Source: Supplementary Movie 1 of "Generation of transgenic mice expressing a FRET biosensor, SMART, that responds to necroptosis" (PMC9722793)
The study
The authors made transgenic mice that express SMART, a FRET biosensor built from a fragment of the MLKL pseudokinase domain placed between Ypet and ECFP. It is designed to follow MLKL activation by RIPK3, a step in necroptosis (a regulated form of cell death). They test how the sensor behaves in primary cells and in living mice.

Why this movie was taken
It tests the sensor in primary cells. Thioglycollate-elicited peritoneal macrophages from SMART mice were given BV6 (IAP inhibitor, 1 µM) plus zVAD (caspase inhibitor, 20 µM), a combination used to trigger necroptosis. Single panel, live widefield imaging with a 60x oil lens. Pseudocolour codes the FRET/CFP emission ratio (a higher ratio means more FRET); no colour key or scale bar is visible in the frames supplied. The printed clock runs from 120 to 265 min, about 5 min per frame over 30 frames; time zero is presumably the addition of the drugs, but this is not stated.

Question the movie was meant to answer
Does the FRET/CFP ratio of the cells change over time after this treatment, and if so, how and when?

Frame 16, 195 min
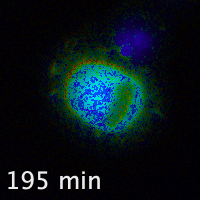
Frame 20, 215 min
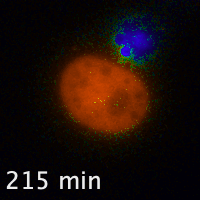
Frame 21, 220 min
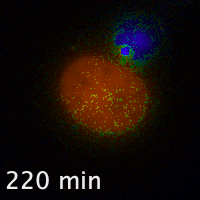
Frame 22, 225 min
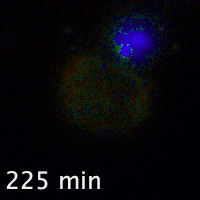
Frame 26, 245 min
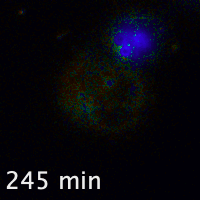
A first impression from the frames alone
Sensor fills the probable nucleus before the cell empties. Seen: at 210 min a compact sensor-poor oval is sharply darker than the cytoplasm. At 215 min it has gained signal while the cytoplasm dims slightly, and by 220 min the two can hardly be told apart. Nearly all sensor is lost only by 225 min. Opposite changes in two compartments are hard to get from bleaching or dimmer illumination. Inference: the nuclear envelope, or its transport barrier, fails 5 to 10 min before gross plasma membrane rupture. The background does not describe this order. Earlier notes report nuclear membrane failure before plasma membrane failure in L929 cells, so the novelty would lie in primary macrophages.

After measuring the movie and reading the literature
Dying macrophage's nucleus fills before cell empties
In one mouse macrophage treated to trigger necroptosis, a fluorescent protein normally kept out of the nucleus appears to flow into it about ten minutes before the cell loses most of its contents, in line with earlier work in cell lines, although the outer membrane may already be leaking slowly by then.

A macrophage dying by necroptosis keeps its MLKL sensor out of the nucleus until late. In the single dying cell of this movie (1 of 1), the dark, presumably nuclear oval fills before the cell empties. The tests that would prove it, confocal sections with a nuclear marker and an impermeant dye, cannot be run here, and the paper's other movies gave no clean repeat.

In the intensity image recovered from the pseudocolour, the nuclear core sits near 81-90 units from 200 to 210 min, then rises to 108 at 215 min. The surrounding cytoplasm falls 10-14% in that step. The nucleus-to-ring ratio goes from 0.57 to 0.78 and then 0.91, and a difference image shows the nucleus gaining while the rest of the cell loses. Fading or a dimmer lamp cannot do both at once. Blurring the 210-min frame past the observed edge softening moves the ratio only from 0.44 to 0.46, against 0.65 observed with the same ROIs. The cell is not contracting at this point.

Some measurements go the other way. Whole-cell signal already falls 11% while the nucleus fills, then 32% and 83%. So the nucleus fills before gross emptying, but which barrier fails first is unresolved at five-minute sampling. Edges soften slightly at 215 min, and the nuclear shadow after emptying is weak against its immediate surroundings.

Nuclear contrast also falls before loss in 3 of 3 lysing cells in the MEF and pyroptosis movies, though in only 3 of 4 of their nuclei. However, a macrophage that contracts without lysing shows a similar rise, 0.55 to 0.75. Those movies therefore neither confirm the event nor tell whether it is particular to necroptosis. That cell's cytoplasm brightened, unlike the main cell's.

The source paper prints this same cell in Fig. 1e, with a RIPK3-inhibited cell whose nuclei stay dark, but discusses only the FRET ratio and sensor release. Its Supplementary Information adds nothing on the point. The same group's 2018 paper had concluded, from HMGB1 leaving the nucleus of L929 cells, with similar findings in MEFs and aMoC1 cells, that nuclear membrane integrity is lost before the cytoplasmic membrane ruptures. What is left as new is inward movement of a cytosolic protein in one primary macrophage.

The filling is seen; its cause, a torn envelope, failed pores or a cleaved sensor, is untested. I judge it a probable new case of a known event, of modest interest.

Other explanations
1) Focus or thickness change placing cytoplasm over the nucleus (0.17). For: widefield imaging; edges about 17% softer at 215 min; a non-lysing contracting macrophage in movie 2 shows a similar N/C rise. Against, in the main cell: no contraction, cytoplasm falls everywhere outside the nucleus, and blur fails; in the movie 2 cell the cytoplasm brightens as it contracts, the opposite of here.
2) Nucleus shrinking or sinking (0.07). For: dark patch shrinks 465 to 377 px from 200 to 210 min. Against: fixed core steady at 81-90 over 200-210 min, then jumps.
3) Bleaching, lamp or display scaling (<0.02). Against: opposite signs; neighbour unchanged from 210 to 215 min.
4) Oval is a vacuole (0.05). For: no DNA dye; two ovals merge into one. Against: like the nuclei of MEFs and control macrophages.
5) Within the best explanation: a general consequence of lytic death rather than MLKL acting on the envelope. Undecided, since the pyroptosis movie is confounded.
6) Cleaved sensor fragment entering the nucleus: not excluded. A faint low band on the tissue blot is not from dying cells.

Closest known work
Nearest, opened: PMC6203740 (Murai 2018, same group; passages read). In L929 cells with SMART, nuclear HMGB1-mCherry enters the cytoplasm before extracellular release and before SYTOX staining; it concludes that nuclear membrane integrity is disrupted before cytoplasmic membrane rupture, with similar findings in MEFs and aMoC1 cells, and proposes MLKL damage to the nuclear membrane. Same: a nuclear barrier change late in necroptosis before gross release. Left as new: a cytosolic sensor going in rather than a nuclear protein going out, and a primary macrophage, in one cell.
PMC5682879 (passages opened): in pyroptotic macrophages permeabilisation precedes lysis; the passages read do not measure nuclear entry.
Abstracts seen in search only, not opened: PMC7184752 (envelope leakiness in apoptosis), PMC7529418 (nuclear membrane ruptures), PMC5206745 (calpain and nuclear pores).

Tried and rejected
Automatic dark-patch segmentation failed at 215-220 min, and its cell mask took in the neighbour after 225 min; fixed ROIs used instead. A minimum-search ROI drifted to the cell edge. Blur, saturation, drift and bleaching did not reproduce the change in the main cell. The claim 'clearly before plasma membrane permeability' was dropped. The claim that other movies repeat it, and that pyroptosis shares it, was cut back after the non-lysing contracting cell gave a similar rise. MEF tracking is unstable: the two seedings disagree (0.43 to 0.81; a check: 0.55-0.68 then 0.76), so no MEF number is relied on. Segmented areas in movies 2 and 3 merge cells and were not used.

